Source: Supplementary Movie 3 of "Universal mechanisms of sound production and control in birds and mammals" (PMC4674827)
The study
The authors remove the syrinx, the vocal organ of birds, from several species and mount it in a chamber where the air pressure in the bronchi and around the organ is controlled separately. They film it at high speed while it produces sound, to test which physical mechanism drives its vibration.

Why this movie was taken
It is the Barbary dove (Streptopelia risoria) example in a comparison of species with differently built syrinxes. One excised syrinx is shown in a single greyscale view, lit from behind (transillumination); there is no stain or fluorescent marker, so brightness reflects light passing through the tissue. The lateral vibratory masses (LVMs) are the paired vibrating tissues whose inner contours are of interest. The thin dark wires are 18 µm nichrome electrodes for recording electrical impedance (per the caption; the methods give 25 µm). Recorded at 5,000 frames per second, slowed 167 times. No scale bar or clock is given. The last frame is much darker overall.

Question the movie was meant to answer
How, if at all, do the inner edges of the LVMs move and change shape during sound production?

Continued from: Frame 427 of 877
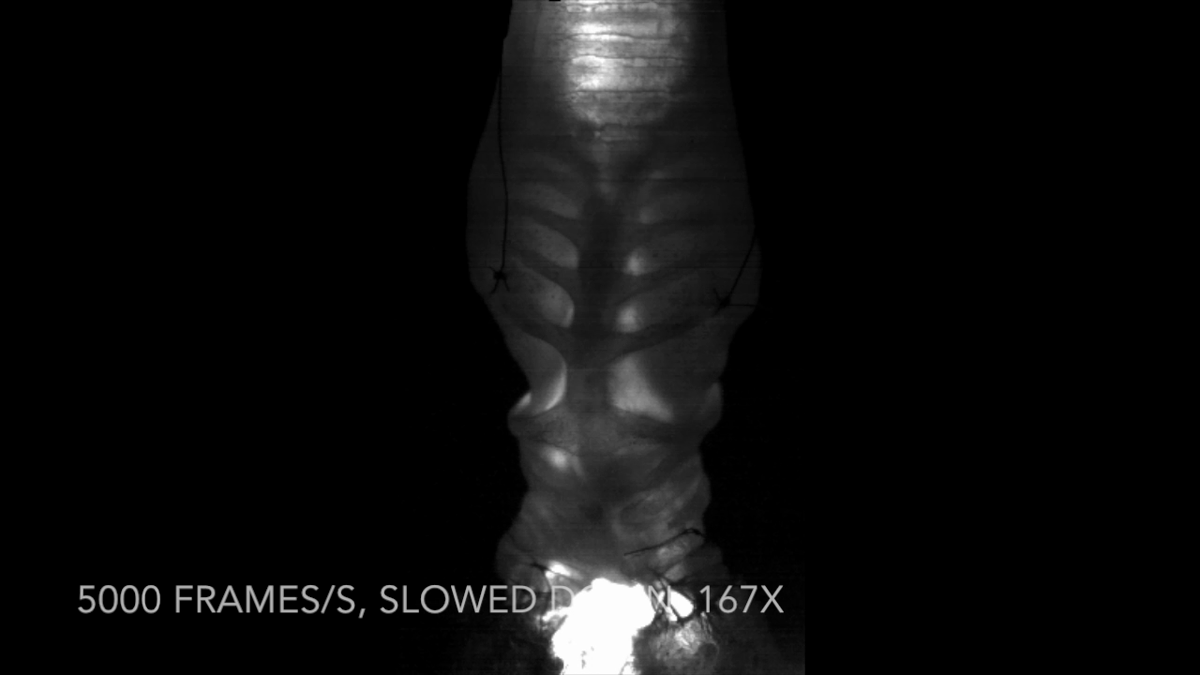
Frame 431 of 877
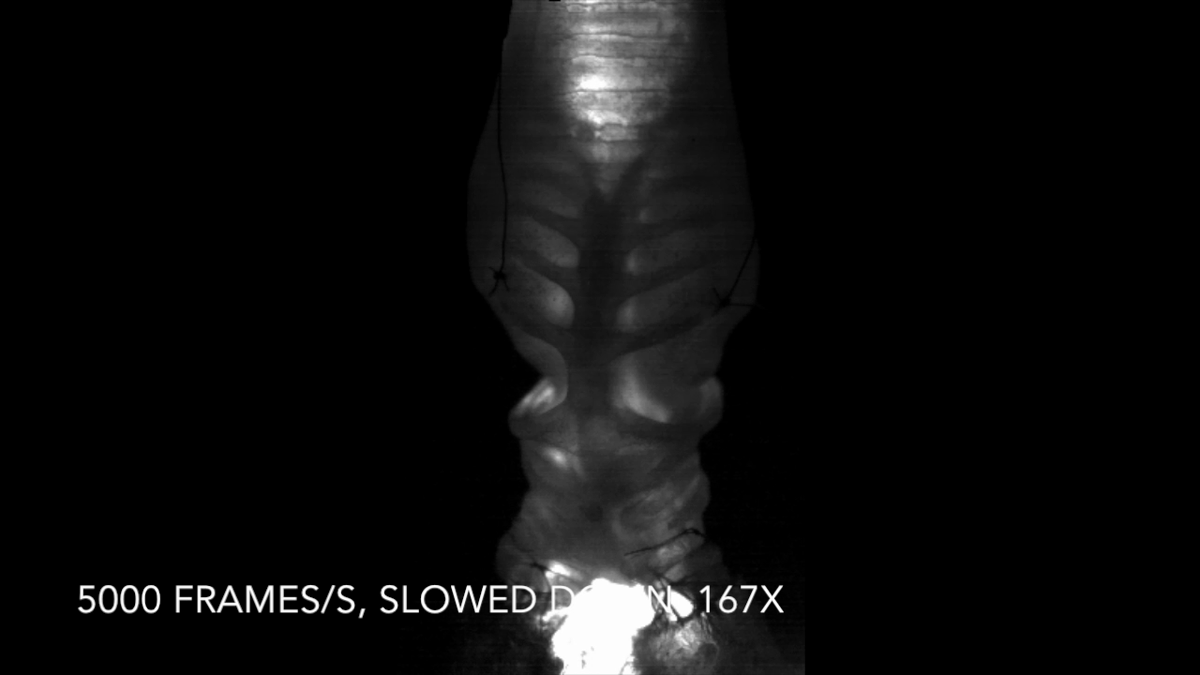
The parting of the LVM edges has now reached the trachea while the edges behind it close, so air is probably escaping as a puff. On the broad-window side, faint gaps first appear beside the upper strut as the lower tracheal light starts to spread. The gaps at the lower cartilage bars then dim, and light fills the lower trachea down to a sharp V at the strut. The sliver on the crescent side also softens into a diffuse glow.

Caudally, the broad window narrows to a band, the crescent's light shifts to its lateral corner, and the crescent-side waist begins to cave in. This is the same sequence as the first fast event, so the tissue wave looks repeatable: the opening runs from bronchi to trachea with closure following, changing the edges' shape. Covering this distance in about 1 ms suggests a wave in soft tissue, though redirected backlight may exaggerate the tracheal opening. The cycle period remains unresolved.

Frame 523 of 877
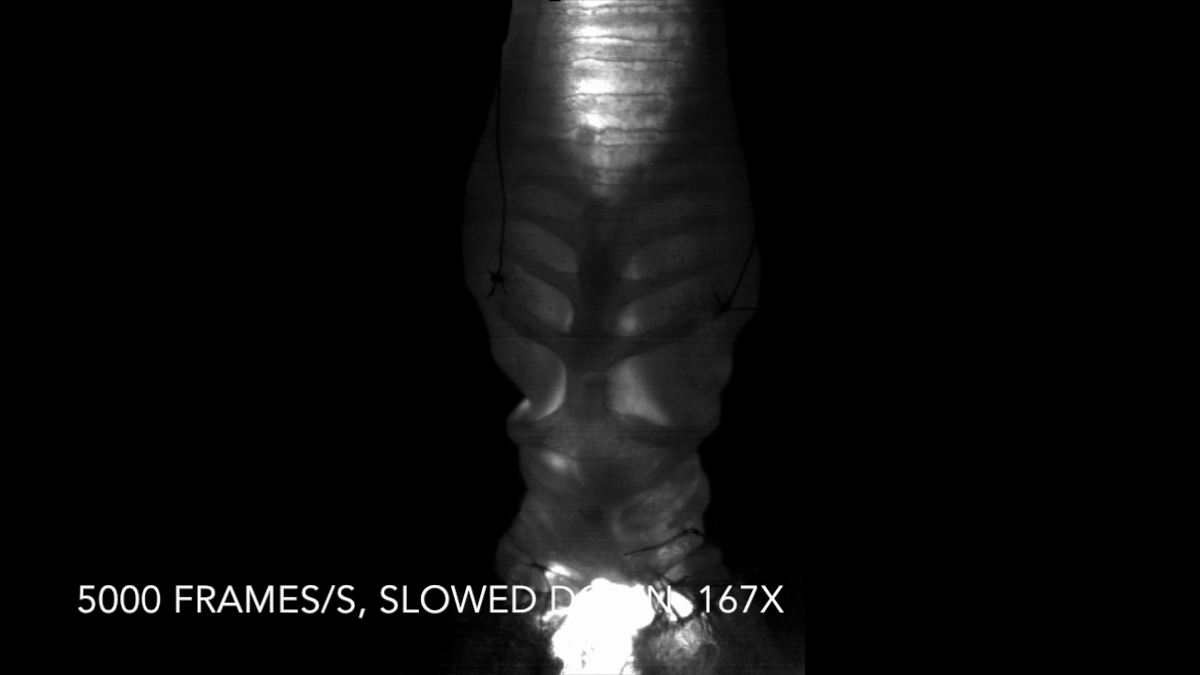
The syrinx discharges, collapses and then fails to start another full cycle for the rest of the interval. The gaps along the inner LVM edges vanish and the waist pinches deeply on both sides within about 1 ms, completing the event already under way. It refills over about 2 ms, then folds again about 4 ms after the first pinch, less completely.

Two milder folds follow, about 5 ms apart, while the wall between them swells further outward than before, especially on the crescent side. A faint gap comes and goes at the lowest bar in step with this swelling, but it never climbs toward the trachea, and the lower trachea stays bright and broad throughout. The bronchial-end wall is therefore still oscillating while the inner edges nearer the trachea hardly take part, so the alternation between the two ends is lost.

The bronchial end can probably flutter on its own, with too little drive reaching the rest of the LVMs to carry the wave up the edge. A steady rhythm cannot be claimed here, since neither the depth nor the spacing of the folds repeats. By the end the wall is swollen and the lowest gap is reopening, broad-window side first.

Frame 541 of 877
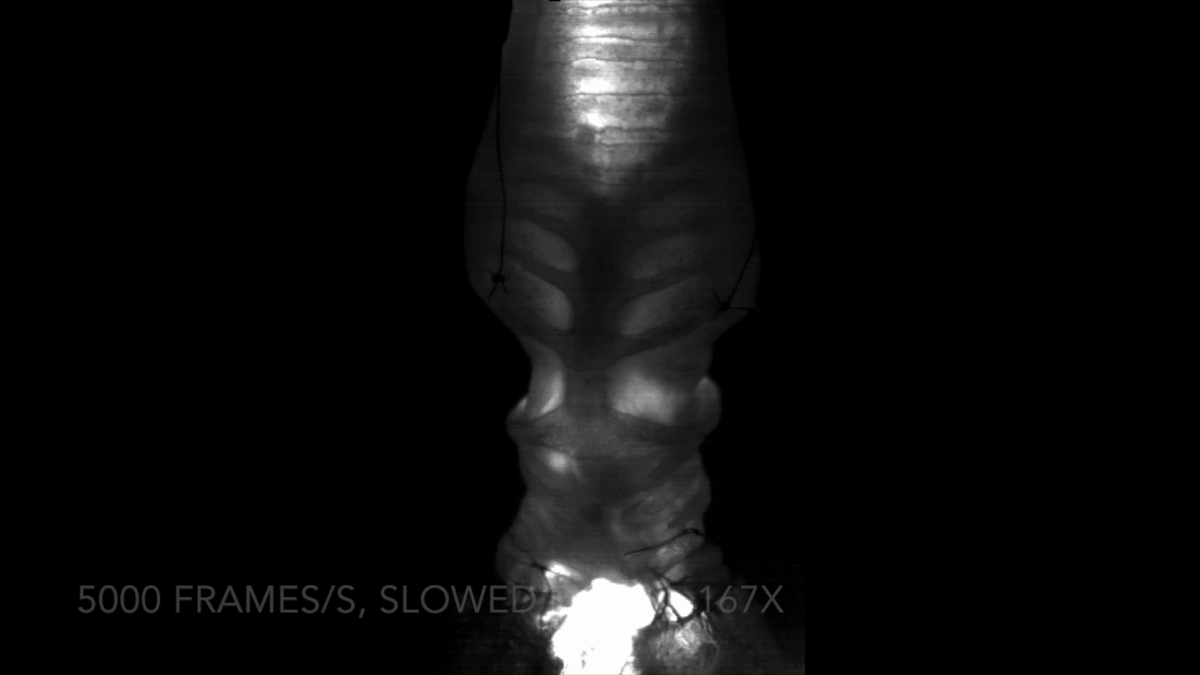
The swollen syrinx collapses deeply again, but without sending an opening up the LVM edges. The crescent-side waist starts to fold first, the faint gaps beside the strut fade at once, and within about 1.6 ms both sides are caved in as far as in the full events. The waist then refills quickly and both windows brighten again over about 1.5 ms, while the gaps beside the strut stay dark.

No row of spots climbs the strut, no sharp V opens, and the lower trachea stays bright throughout. The bronchial-end wall can thus collapse without the travelling wave, so a deep pinch alone does not mark a full cycle of the inner edges. Falling luminal pressure as air escapes, helped by elastic recoil, would explain the fast collapse.

This fold comes about 4 ms after the previous mild one and is much deeper, so the bronchial-end movement is regaining amplitude, though the cycle is still irregular.

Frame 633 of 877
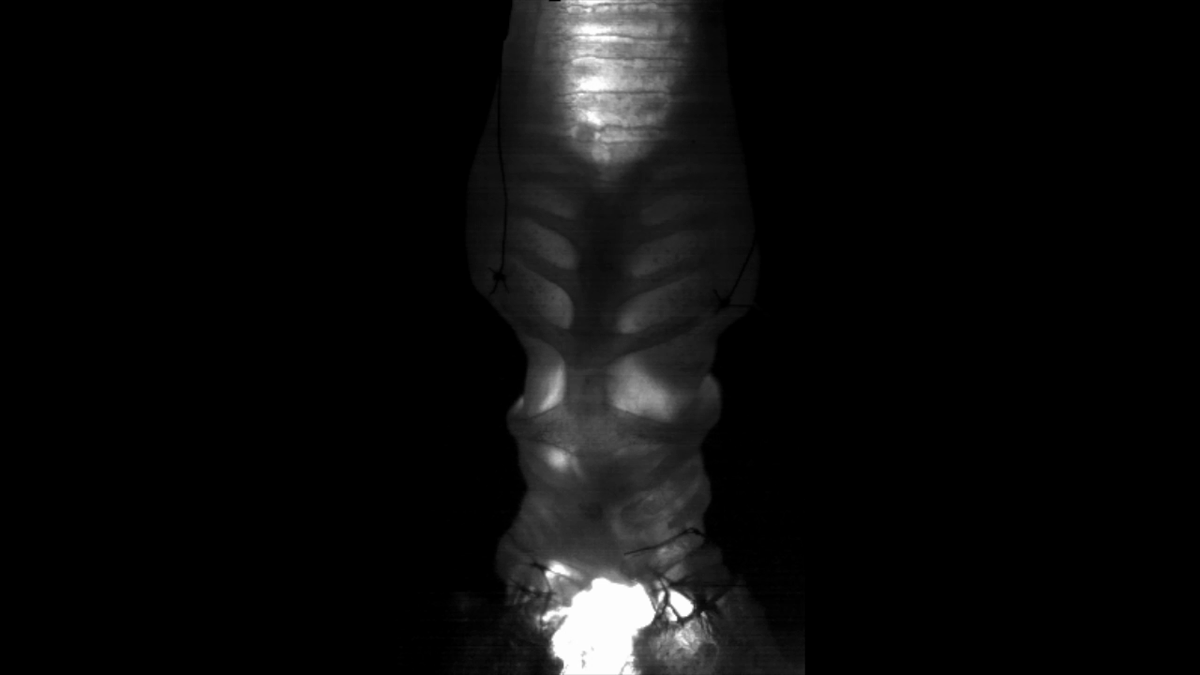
The syrinx now runs through two full cycles of loading and collapse in a row, which is the best evidence so far for self-sustained oscillation of the LVM wall. From partial recovery, the waist fills and bright gaps open along the inner LVM edges, strongest on the broad-window side. In each cycle the gaps climb bar by bar toward the trachea within about 1 ms, the lower tracheal light dips and then reaches down to a V at the strut, and the waist caves in deeply, crescent side leading slightly. It then refills over several milliseconds and loads again, ending in recovery after the second collapse.

The two cycles are 44 frames apart, or nearly 9 ms if each is one camera frame, close to the spacing of the first two full events. The irregular stretch before this therefore looks like a lapse of the full wave rather than a different rhythm. That gives roughly 114 Hz, well below the coos of related doves, which span about 0.3-1.4 kHz (PMC5006167), perhaps because the muscles that tense the LVMs are inactive.

With no neural input, airflow probably replaces the energy lost each cycle. The sound source itself remains unproven without a sound trace.

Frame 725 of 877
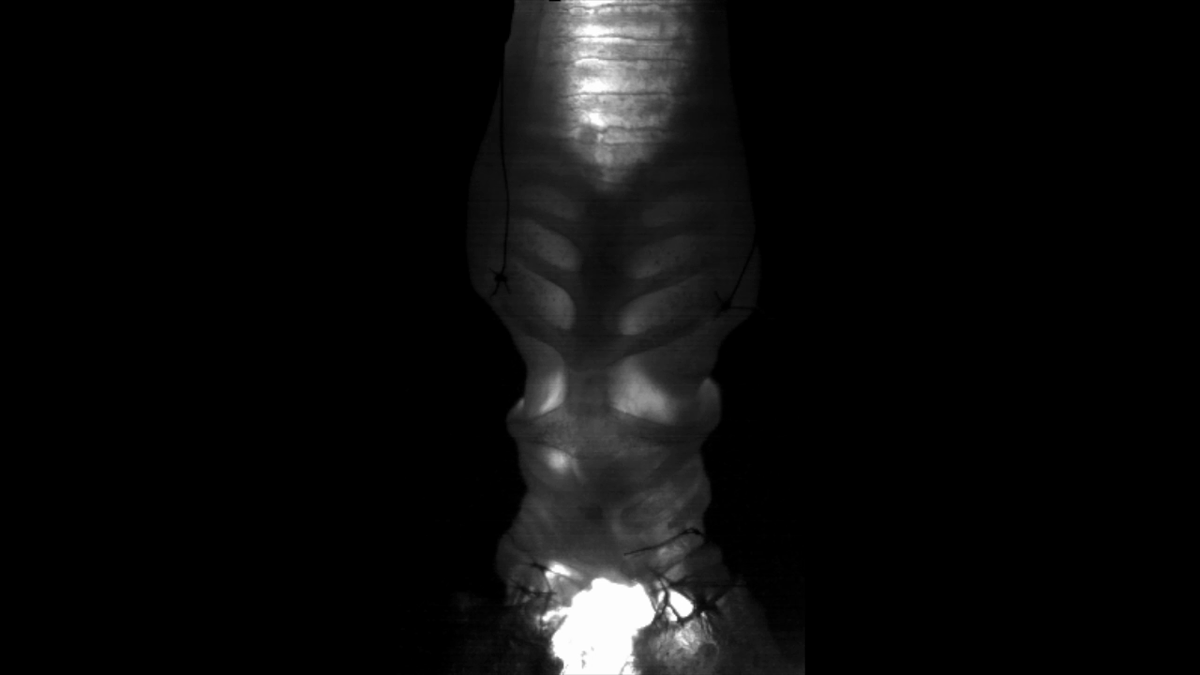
The LVM wall keeps cycling, but one extra collapse interrupts the rhythm. From the refilled posture the wall loads, gaps climb beside the strut, a V opens in the lower trachea and the waist caves in. The waist refills only partly and then folds a second time about 4 ms later, now without any gaps beside the strut and with the lower trachea staying bright. It then refills properly, loads, and runs through another full wave with a deep collapse, ending refilled.

The two full waves show the phase lag clearly. The crescent-side waist is already folding while faint gaps persist beside the upper strut, so the bronchial end is closing as the tracheal end still parts. The inner LVM edges therefore probably change shape as a wave instead of swinging as rigid flaps.

The extra fold delays the next wave: the full waves are about 11 ms apart here, against nearly 9 ms before. The bronchial-end wall can evidently fold on its own between waves, and a full wave follows only after it has refilled and loaded. This supports self-sustained oscillation, with a cycle that is not yet steady.

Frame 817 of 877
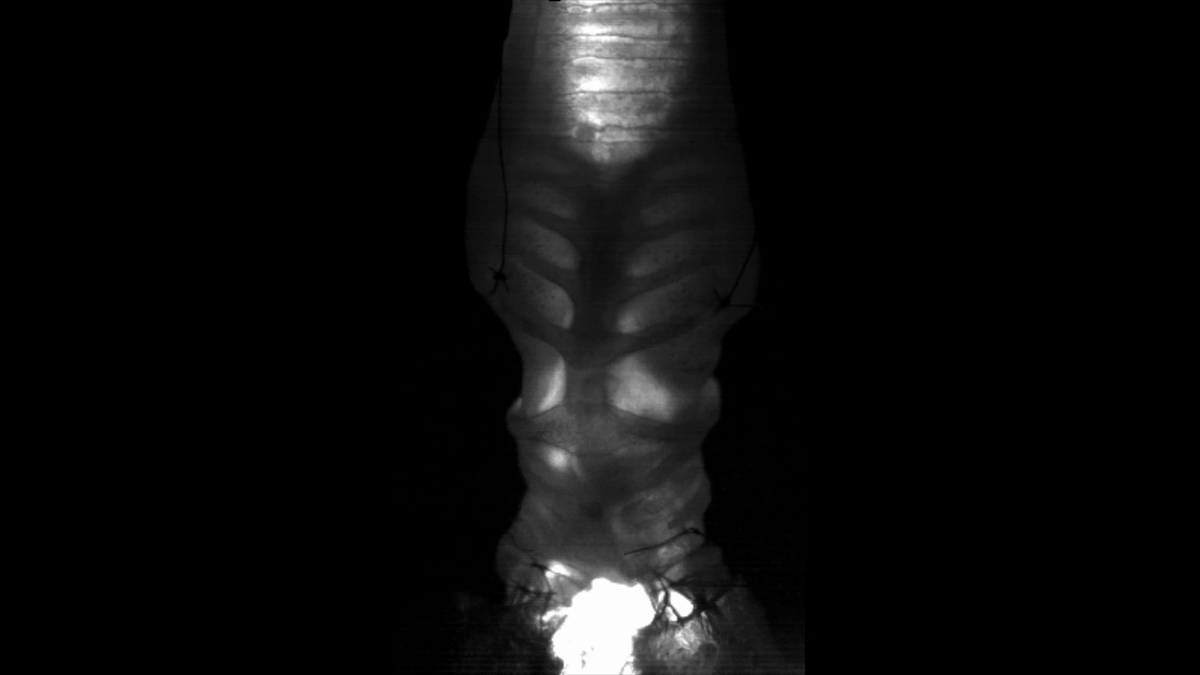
The LVM wall is sustaining its oscillation, passing through two full waves and refilling after each. From the refilled posture, the wall loads until a bright gap opens at the lowest bar on the broad-window side. Gaps then appear at successive bars toward the trachea over about 0.8 to 1.2 ms, the lower tracheal light dips and spreads back down to a V, and the waist caves in deeply, with the broad-window side reaching its deepest point up to 0.8 ms after the other. It refills, loads again and repeats the same order.

No extra shallow folds without gaps intervene, so this is the most regular stretch so far. The waves are about 8 ms apart (roughly 125-130 Hz), slightly quicker than the earlier pair of regular cycles, so the oscillation is probably both settling and speeding up. Rising bronchial pressure could do this, but nothing here reports pressure.

A repeatable cycle without nerves or active muscle strongly supports self-sustained, flow-driven tissue vibration, and the bar-by-bar spread supports a wave along the LVM edges. Whether this vibration alone produces the sound still needs an acoustic or flow record.

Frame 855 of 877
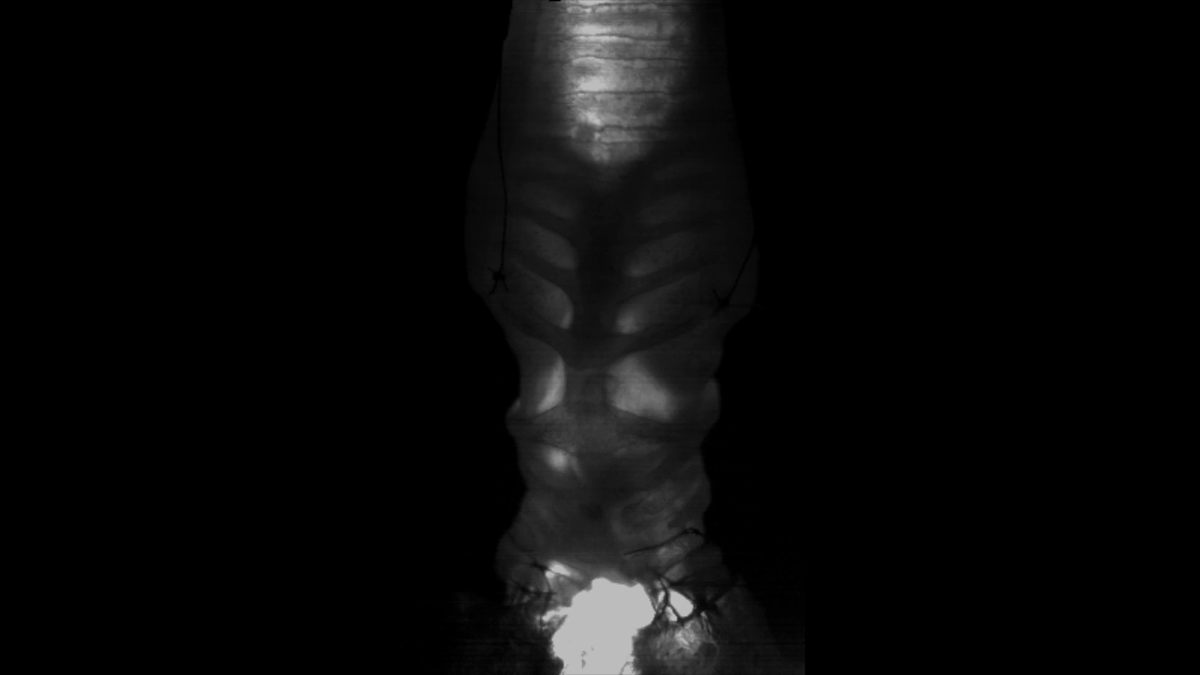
The LVM wall completes another full cycle, seen at steps close enough to follow its order. Gaps widen along the inner edges at the two lowest cartilage bars, stronger on the broad-window side, while the tracheal light withdraws. Within about 1.4 ms, light reaches a narrow V at the strut and faint spots remain beside it, yet the crescent-side waist is already folded. Both sides then cave in, the V blurs and the gaps vanish; the wall refills more slowly until the lowest gaps return.

The edges thus part from bronchi toward trachea and close in the same order, so their shape changes as a travelling wave, the phase lag by which flow probably drives the tissue.

The wave follows the previous one by about 38 frames, roughly 7.5 ms (130 Hz), so the oscillation has sped up from nearly 9 ms in the first pair of regular cycles. The final overall dimming appears to be a movie fade, not tissue closure. The sound source still needs an acoustic record.

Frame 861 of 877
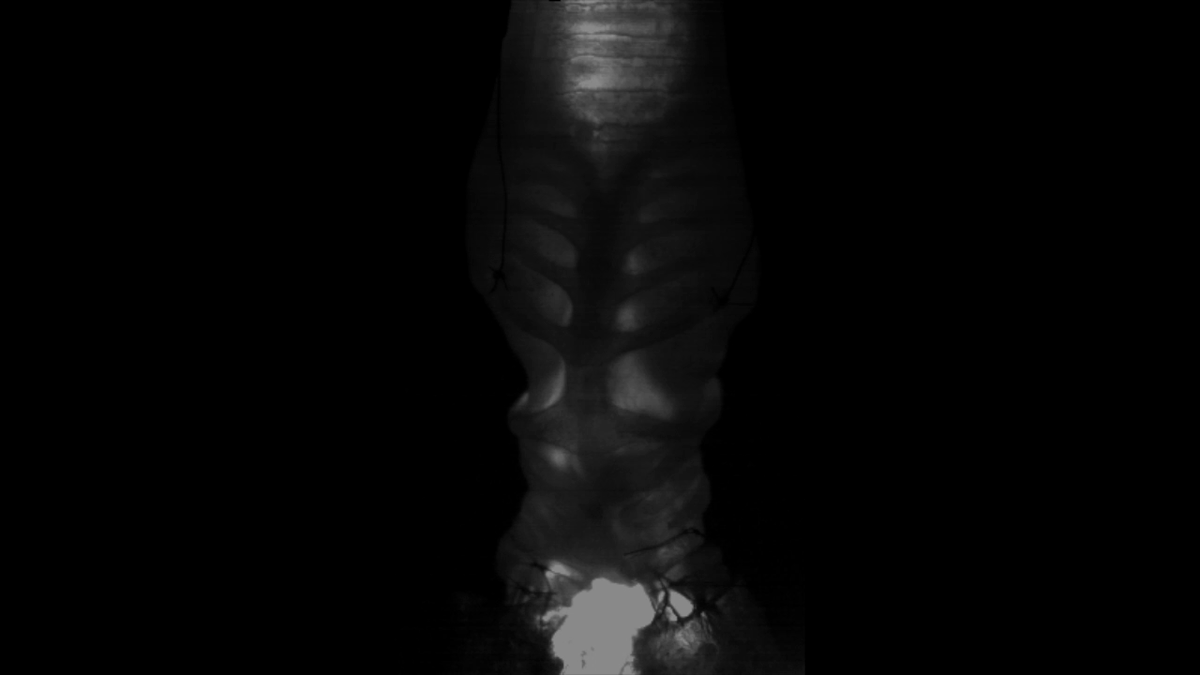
The LVMs are entering another opening cycle, with their inner edges parting toward the trachea as their bronchial ends start to close. On the broad-window side, the gap at the lowest bar persists and a new spot opens one bar further up beside the strut, with a fainter one above it. These spots stand out even as everything else dims, so they probably mark real local openings. Meanwhile the tracheal light withdraws beyond the fade, leaving only a weak glow at the strut; this usually comes with the lower gaps at their widest and does not by itself show that the edges are closed there. Caudally, the crescent thins, light appears at its lateral corner and the crescent-side waist folds inward; the broad window narrows only slightly.

This order, within about 1.2 ms, matches the start of the earlier fast event and again fits a bronchus-to-trachea wave, with the two sides still unequal. The backlight itself is dimming too, which supports the movie-fade reading. The interval is too short to refine the cycle period.

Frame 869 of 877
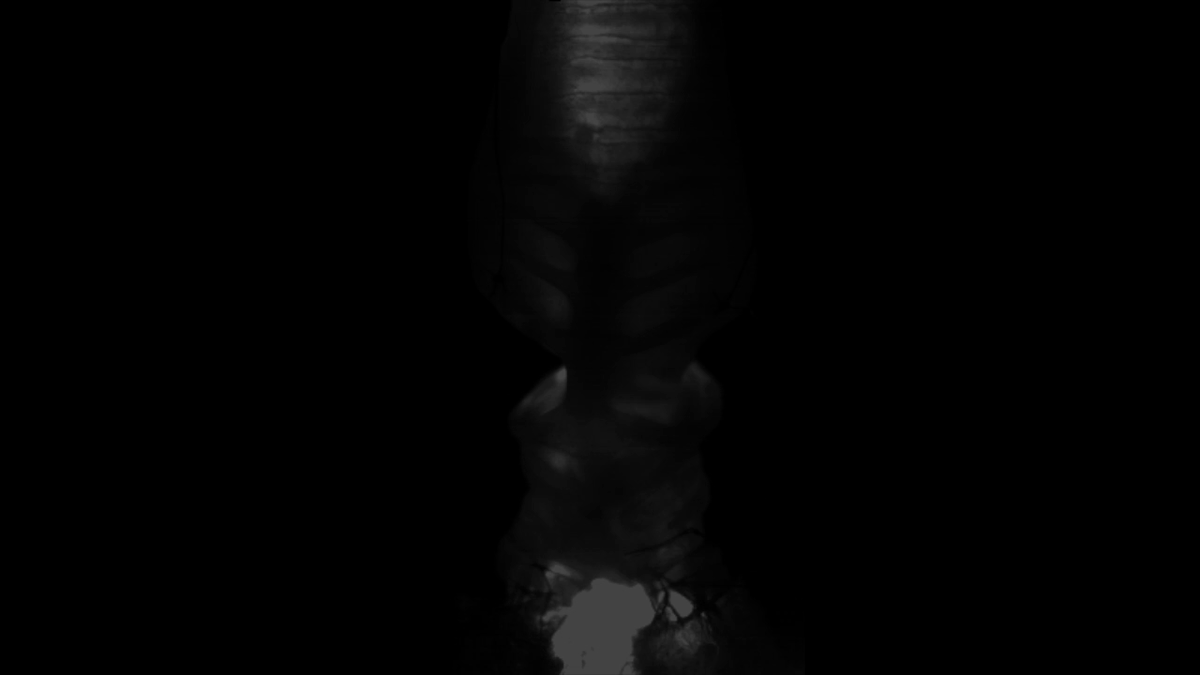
The LVM wall completes another closing phase: its bronchial end collapses as the opening reaches the tracheal end. On the broad-window side the row of gaps first extends up the strut to the higher bars, then fades from the lowest bar upward. The crescent-side waist folds deeply within about 0.8 ms while the broad-window side is only narrowing, then both cave in and the broad window shrinks to a dim band. Light reaches the strut from the lower trachea and then spreads into a wider, softer V. That spread occurs despite the fade, and the gaps dim faster than the backlight, so both probably reflect tissue movement.

Air has probably passed from between the LVM edges into the trachea, letting luminal pressure fall and the caudal wall fold inward. The order again fits a bronchus-to-trachea wave with a left-right lag.

This wave follows the previous one by about 36 frames, or just over 7 ms (about 140 Hz), the shortest spacing so far, so the oscillation was still quickening as the movie ended. The sound source remains untested here.

